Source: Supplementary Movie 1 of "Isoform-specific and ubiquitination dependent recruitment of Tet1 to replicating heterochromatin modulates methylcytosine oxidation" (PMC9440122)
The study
Tet enzymes oxidise the DNA mark 5-methylcytosine. Tet1 exists as a full-length protein and as a shorter isoform, Tet1s, which lacks the N-terminal part including the zinc finger domain. The authors ask where each isoform sits in the nucleus during the cell cycle and what controls this.

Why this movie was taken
It follows the short isoform in a living cell; a companion movie does the same with full-length Tet1. C2C12 mouse myoblasts were co-transfected with mRFP-PCNA and GFP-Tet1s and imaged from about 8 h after transfection on a spinning disk confocal. PCNA is part of the DNA replication machinery, and its nuclear pattern is used to tell the stage of S phase; cells with an early S-phase pattern were chosen at the start. Three panels show the same nucleus: left, PCNA alone (grey); middle, Tet1s alone (grey); right, merge with PCNA red and Tet1s green. Single mid-height optical planes, one every 20 min, with a printed clock from 0 to 620 min. Scale bar 5 µm.

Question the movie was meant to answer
How is Tet1s distributed in the nucleus over time, and does its distribution relate to that of PCNA at any stage?

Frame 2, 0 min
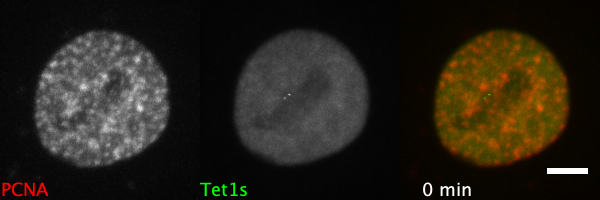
The nucleus of this mouse myoblast is in early S phase, copying its gene-rich euchromatin while most of its Tet1s is spread through the nucleoplasm. PCNA is the ring-shaped clamp that holds polymerases on DNA and recruits other factors to forks, so its foci mark active replication sites. Here it forms many small foci throughout the nuclear interior, sparing the nucleolar region, as expected for early S. In mouse cells, euchromatin generally replicates first, facultative heterochromatin around the nuclear and nucleolar edges next, and the heavily methylated pericentromeric chromocenters later. A full S phase takes many hours (about 7 h in HeLa cells, PMC3447815).

Tet1s keeps the catalytic domain that oxidises 5-methylcytosine but lacks the N-terminal part with the zinc finger, which could change how it finds chromatin. Its signal is nearly uniform and weaker over the elongated nucleolar region. It is only about a tenth brighter at PCNA foci, too little to stand out by eye; open euchromatin richer in both proteins, slight channel crosstalk or weak binding could each explain that. So active forks alone do not strongly concentrate it at this stage. The exception is a pair of tiny bright Tet1s spots beside the nucleolar region, with no obvious PCNA counterparts; they could be small aggregates of overexpressed protein or a local binding site. The test is whether Tet1s redistributes as replication moves into other chromatin.

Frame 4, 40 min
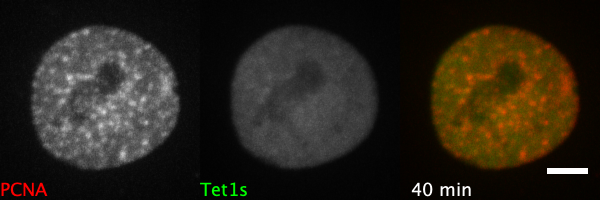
The cell is still in early S phase, and its replication machinery keeps working at a similar number of sites. PCNA foci stay about equally dense in the nuclear section (58 per 100 µm² at 0 min, 55 at 40 min), with several now along the nuclear edge and a short row beside the nucleolus. Known biology would let individual sites turn over within such a steady pattern: as neighbouring replicons finish, clamps are unloaded and PCNA is loaded again at newly fired origins. The foci at the two borders may be the start of the shift toward mid S, but foci still fill the interior and no large chromocenter-like clusters have appeared.

Tet1s barely follows this pattern. It stays diffuse through the nucleoplasm and weaker in the nucleolus, with an excess of only about a tenth at the foci, so it shows no strong accumulation at the forks active now. Its two bright spots are gone by 20 min and do not return, which argues against a lasting binding site in this plane, though they may have dispersed or drifted out of focus. The nuclear cross-section widens by about 15%, from 209 to 241 µm², from growth, flattening or a shift in the plane.

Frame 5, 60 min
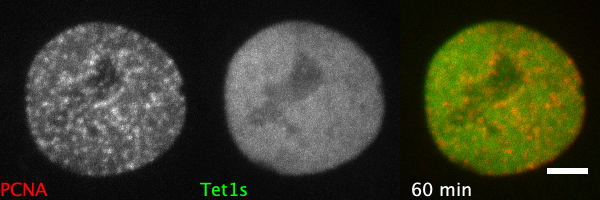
The cell is still replicating mainly in an early-S pattern, but forks are now also working along the nucleolar border, where PCNA foci line up in a short string. Other foci dot the nuclear edge. Chromatin at these two borders typically replicates toward mid S, so this may be the first step of that transition. Many small foci still fill the interior, however, and a single plane cannot separate newly fired origins from sites that moved into focus.

Tet1s remains diffuse and does not concentrate along the perinucleolar string or at other foci, so replication at this border has not visibly recruited it; its small excess at PCNA foci is down to about 5%. It is still depleted from the nucleolus, whose lobes now stand out more clearly. The Tet1s signal nearly doubles, but the cell-free background doubles with it, so changed exposure or scaling explains this better than a burst of synthesis, and may also explain the smaller excess. The nuclear cross-section widens by a further 17% to about 280 µm², the largest step so far, so the nucleus is probably growing or flattening, or the plane has moved closer to its widest level.

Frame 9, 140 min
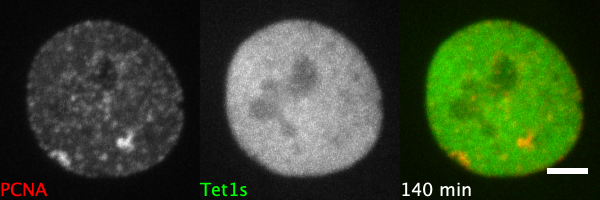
The cell is moving out of early S phase and has begun copying two compact chromatin territories almost together. PCNA gathers as a bright focus in the interior by 100 min, with a fainter one at the nuclear edge. By 120 min both are large, irregular patches, about 5 and 2 µm² in this plane, and they persist at 140 min. Such synchrony suggests many neighbouring origins firing within each territory. These are probably the two inactive X chromosomes: C2C12 cells are nearly tetraploid, most carry two, and each replicates in a synchronous burst in the first half of S phase (PMC11514477). No X marker is imaged, so early-firing chromocenters remain possible, though those are usually rounder. The dispersed foci keep their density, so replication continues elsewhere; their dimmer look at 140 min comes with a dimmer background and probably reflects display scaling.

Tet1s stays diffuse. At the interior patch, where PCNA is about 2.5 times its surroundings, Tet1s is level with them, and at the edge patch it is slightly lower. So even densely packed forks do not concentrate it; the merge there is PCNA over the general Tet1s pool. Its abrupt brightening at 140 min comes with a brighter background and is also probably scaling.

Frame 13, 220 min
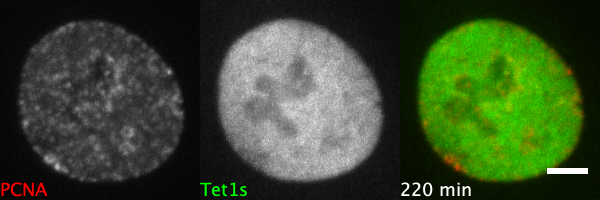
The cell is finishing the two synchronously replicated territories and moving into a mid-S pattern. The interior PCNA patch stays compact to 160 min, loosens at 180 and breaks into weaker foci by 200. The edge patch remains bright until 200, then shrinks to a remnant at 220. Clamp unloading as neighbouring forks finish would explain this. The interior burst lasts roughly 80-100 min, close to the average of about 80 min for the inactive X in C2C12 cells (PMC11514477), which supports that identity without proving it; some signal may also have left the plane. PCNA foci now line much of the nuclear edge and the nucleolar lobes, where facultative heterochromatin typically replicates.

Tet1s still does not gather at these forks. From 200 min it is about a fifth weaker in a small zone near the former interior patch, where small PCNA foci partly encircle darker spots. PCNA is not low across this zone, as it is in the nucleolus, so compact chromatin that partly excludes Tet1s fits better than another nucleolar lobe. So neither finishing these territories nor starting mid S has visibly recruited Tet1s; chromocenter replication is still to be tested.

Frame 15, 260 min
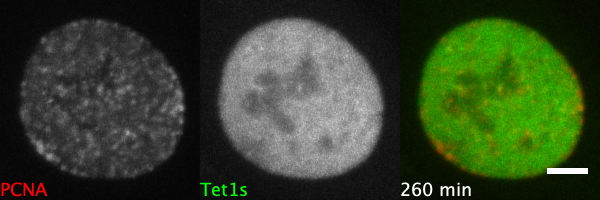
The cell stays in a mid-S pattern, copying chromatin along the nuclear edge and around the nucleolar lobes. PCNA foci still line both borders. The edge territory is slow to finish: its PCNA cluster is still bright at 240 min and weakens only by 260, so its activity outlasts that of the interior territory. Late-firing origins there, or adjacent peripheral heterochromatin starting to replicate, could explain the tail. By 260 min a new PCNA cluster brightens on the opposite nuclear edge, as replication starts in another peripheral region; no chromocenter-like rings are clear yet.

Tet1s remains diffuse and is not enriched at the new edge cluster. The weak zone near the former interior patch condenses into a small, rounder gap with PCNA foci beside it. Tet1s is about a fifth lower there while PCNA is near its nuclear average, whereas nucleolar lobes tend to be poor in both, so a compact chromatin domain is more likely than a lobe coming into focus. Tet1s also looks thinner beside the older edge cluster, which would fit partial exclusion by compact chromatin. At 260 min a tiny Tet1s spot between nucleolar lobes lies near PCNA foci, but one frame cannot establish recruitment.

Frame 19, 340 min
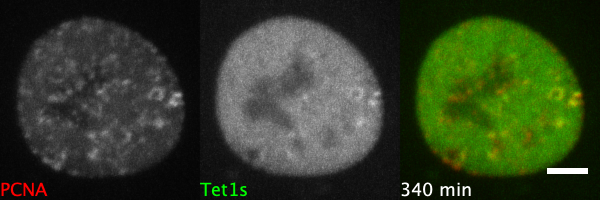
The cell is moving from mid into late S phase, and Tet1s now gathers clearly at a subset of replication sites for the first time. Many dispersed PCNA foci disappear as the remaining ones coarsen, and by 320 min PCNA forms a ring about 2 µm across near the nuclear edge beside a bright, curved cluster. These look like chromocenters: in mouse cells, pericentromeric DNA is known to replicate at the chromocenter surface, giving PCNA rings and horseshoes.

Tet1s appears as faint specks in this region at 280 min, marks the edge cluster by 300 and traces the ring by 320; a third focus nearby is clear by 340. At the edge cluster PCNA is already bright at 280, so Tet1s arrives after the forks, and it is then about 30% above its surroundings. PCNA at the opposite edge and most foci around the nucleolus show little or no enrichment, and the bright territories at 120 min showed none, so bleed-through is unlikely. Replication alone is therefore insufficient; something about this heterochromatin probably matters, perhaps dense hemimethylated DNA and the maintenance factors, such as UHRF1, that gather there. Most Tet1s remains diffuse.

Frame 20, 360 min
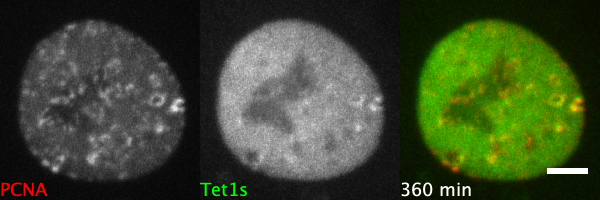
The cell continues into late S phase, and the link between Tet1s and a subset of replication sites is holding. The PCNA ring near the nuclear edge persists with little change in size, and the cluster beside it looks more open. This fits forks still working on the surface of a compact chromocenter, with clamps being loaded and unloaded along it. Tet1s still marks the ring, the edge cluster and the focus nearby, so its accumulation lasts across several frames rather than being a chance overlap.

Selectivity also persists. PCNA along the nucleolus and in the opposite edge cluster remains mostly poor in Tet1s, although one focus on the inner side of that cluster and an interior cluster near the same edge now overlap slightly more with it. Gradual recruitment as more heterochromatin replicates is possible, but both channels brighten overall, so the gain is uncertain. The diffuse pool still dominates, which suggests that only a small fraction of Tet1s is held at these sites.

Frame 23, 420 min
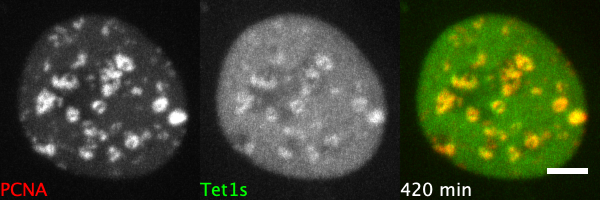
The cell is now in full late S phase, with chromocenters across the nucleus replicating almost together and Tet1s gathering at most of them. PCNA coarsens at 380 min and by 400 forms rings, horseshoes and clumps. Its diffuse pool falls by about a quarter between 360 and 420 while total nuclear PCNA hardly changes, so clamps have moved from the nucleoplasm onto chromatin. The ring near the edge has filled in by 420, probably as forks move inward or the plane shifts.

Tet1s copies these shapes, even around the nucleolus, where PCNA foci lacked it at 360. At some sites it lags: a perinucleolar PCNA ring is clear at 400, when Tet1s is only about 10% above its surroundings, but Tet1s reaches about 50% at 420. PCNA also brightens in that step, which accounts for part of the gain. Tet1s therefore probably follows replication rather than marking chromocenters beforehand. Small peripheral foci remain mostly poor in Tet1s.

One small Tet1s-poor gap outside the nucleolus at 360 becomes ringed by PCNA at 400 and enriched in Tet1s at 420. This gap was therefore probably a compact chromocenter that held little Tet1s until it replicated.

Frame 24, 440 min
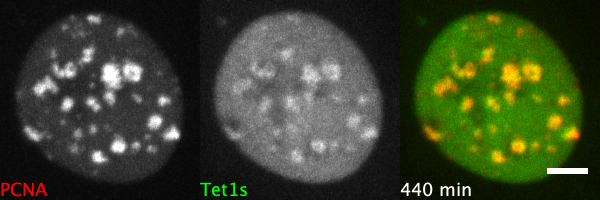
The cell remains in late S phase, with forks apparently working through the chromocenters rather than only around them. By 440 min several PCNA rings have closed into solid clumps, and the loose cluster beside the nucleolus has become one bright, compact patch, while a neighbouring chromocenter keeps its ring. This mix suggests that chromocenters replicate in the same window but not in lockstep. The nucleus has also turned by about 15° since 420, which carries the sites to new positions without new firing, and if it tilted too, some rings may simply be cut nearer their top or bottom.

Tet1s keeps matching these shapes, including the persistent ring and a horseshoe near the nucleolus. Where small interior PCNA foci fade, Tet1s is faint too, so it shows no clear sign of staying behind after clamps leave, though 20 min steps could hide a short delay. One edge cluster is still PCNA-rich but comparatively Tet1s-poor, beside a small Tet1s gap that may be compact chromatin. Enrichment therefore still varies between sites. Most Tet1s remains diffuse: its excess at PCNA sites is about 7% of the nuclear signal in this plane.

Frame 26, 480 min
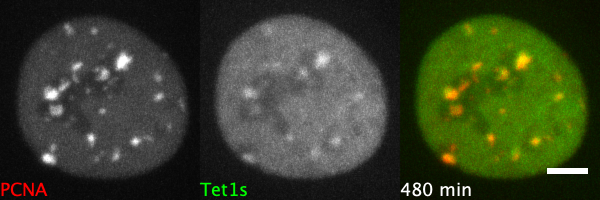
The cell is now running down late S phase, finishing many chromocenters, and Tet1s is leaving them along with the replication machinery. Most PCNA clusters persist at 460 min, then many shrink or vanish by 480, and the area they cover falls from about 68 µm² at 440 to 25 µm². The compact patch beside the nucleolus loosens first and ends as a small, faint horseshoe, while the neighbouring ring closes into a solid clump that stays bright. The diffuse PCNA pool brightens although total nuclear PCNA does not rise, as expected if unloaded clamps return to the nucleoplasm.

Tet1s weakens at the fading sites and stays clearest at that bright clump, where it is about twice its surroundings, with little sign of lingering on replicated DNA. Its enrichment therefore seems tied to ongoing heterochromatin replication rather than being a lasting mark. Sites still differ: a PCNA strand near the nucleolus carries almost no extra Tet1s, and the edge cluster carries a moderate amount.

A small Tet1s gap opposite that edge cluster now lacks strong PCNA; it could be compact chromatin already replicated, so gaps need not mean unreplicated chromocenters.

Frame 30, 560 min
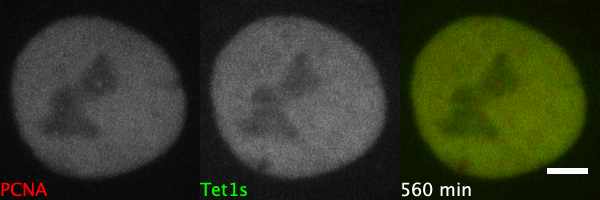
The cell finishes DNA replication and passes from late S into G2, and Tet1s returns to a wholly diffuse distribution. PCNA clusters shrink sharply by 500 min, and three bright foci remain beside the nucleolus at 520. These fade at 540, leaving only a trace by 560. The diffuse PCNA pool brightens and evens out while total nuclear PCNA stays constant, so clamps have been unloaded into the nucleoplasm; following late S, this pattern indicates G2 rather than G1.

Tet1s disappears from most sites first: it is clear at only two clusters at 500 and undetectable at 520, even though the three PCNA foci are still bright. Two of these foci appear to trace back to sites with a modest Tet1s excess at 480, lost by 500 while PCNA stayed as bright. Tet1s therefore probably leaves before the last clamps do, as if the heterochromatin it needs has been finished there; the third focus had none, and small amounts could hide in the diffuse pool. Either way, no lasting chromocenter enrichment is visible.

A small Tet1s gap near the former edge cluster persists while PCNA is much less depleted, so compact, probably replicated chromatin may limit Tet1s more than PCNA.

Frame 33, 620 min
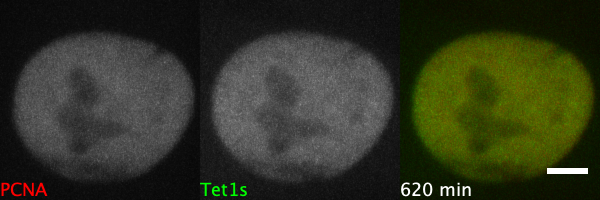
The cell is now in G2, with replication finished and neither PCNA nor Tet1s held at visible sites. The last PCNA trace at the nucleolus is gone by 580 min, and no focus returns through 620. Both proteins stay inside the nucleus and outside the nucleolus, so the envelope is probably intact and mitosis has not begun. The nucleus turns, dents and smooths on one side, and both signals dim along that edge, probably because it deforms or tilts through the plane.

Several faint, rounded Tet1s gaps appear near the opposite edge, probably compact, replicated chromocenters. Tet1s is about 15-20% lower there and PCNA about 10% lower, so such chromatin probably limits both proteins and Tet1s somewhat more.

Across the movie, Tet1s is almost wholly diffuse in early and mid S, joins PCNA at replicating heterochromatin in late S, then disperses. Its recruitment is thus transient and stage-specific in this one overexpressing cell; the movie shows neither the binding partner nor 5-methylcytosine oxidation.

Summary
This myoblast copied its genome in stages, and Tet1s clearly joined the replication sites only near the end. At 0 min, in early S, PCNA clamps marked many small forks in euchromatin while Tet1s was almost wholly diffuse and weak in the nucleolus. From about 100 to 260 min, forks worked through two compact territories and, increasingly, along the nuclear and nucleolar borders, still without clear Tet1s enrichment. Faint Tet1s specks appeared at 280 min; Tet1s marked an edge cluster by 300 and a PCNA ring by 320, probably chromocenters beginning replication. At 400–440 min, in full late S, many chromocenters carried PCNA rings or clumps and Tet1s copied most of them, although its excess there was only about 5–7% of the nuclear signal in the plane. Both left as sites finished from 480 min, with Tet1s undetectable by 520 at three PCNA foci that were still bright. From 580 to 620 min neither formed foci, consistent with G2. Recruitment thus probably requires something present at replicating late heterochromatin beyond active forks alone.

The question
Tet1s is diffuse in the nucleoplasm, weaker in the nucleolus, in early and mid S and again in G2, but partly accumulates with PCNA at replicating heterochromatin in late S. The movie answers this clearly for this cell. Frames at 0 and 140 min show PCNA foci without visible Tet1s enrichment, 320–340 show selective overlap, 400–440 show the strongest overlap, at up to about twice the surroundings, and 580–620 show dispersal. In the companion movie, full-length Tet1 stays diffuse over equally bright late-S PCNA clusters, which argues against bleed-through and suggests the recruitment differs between isoforms. A weak Tet1s excess at early-S foci (about 10% at 0–40 min, about 5% after the imaging settings change) could be shared euchromatin, crosstalk or weak binding. Generality is answered only partly: this is one overexpressing cell in single planes, with no M or G1. Display changes prevent comparing absolute amounts over time, though ratios within a frame hold. Overlap does not prove binding to PCNA, and neither the recruiting factor nor 5-methylcytosine oxidation is shown.

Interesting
First, two territories replicate almost together by 120 min without recruiting Tet1s. They are probably the two inactive X chromosomes that most C2C12 cells carry, which replicate synchronously over about 80 min (PMC11514477); the companion cell also shows two such patches at 200 min. That would mean that compact, replicating heterochromatin is not sufficient. I am confident of the missing enrichment, and fairly confident of their identity. Xist RNA or H3K27me3 labelling with PCNA would test it.

Second, Tet1s appears after PCNA at some chromocenters (280–320 and 400–420 min) and is lost before PCNA at two of the last foci (480–500 min). It may bind a short-lived state, such as hemimethylated DNA with UHRF1; UHRF1 is reported to switch its main target from PAF15 to histone H3 in late S (PMC7060239), which could make such a state stage-specific. Site tracking across 20 min steps is uncertain, so my confidence is moderate. Faster 3D imaging, photobleaching and UHRF1 depletion would help.

Third, small Tet1s gaps outside the nucleolus occur before and after late S; one was ringed by PCNA, then gained Tet1s (360–420 min). PCNA is less depleted in these gaps than in the nucleolus, so they are probably compact chromocenters that limit access until they replicate. My confidence is moderate. Live labelling of satellite DNA and nucleoli would confirm it.

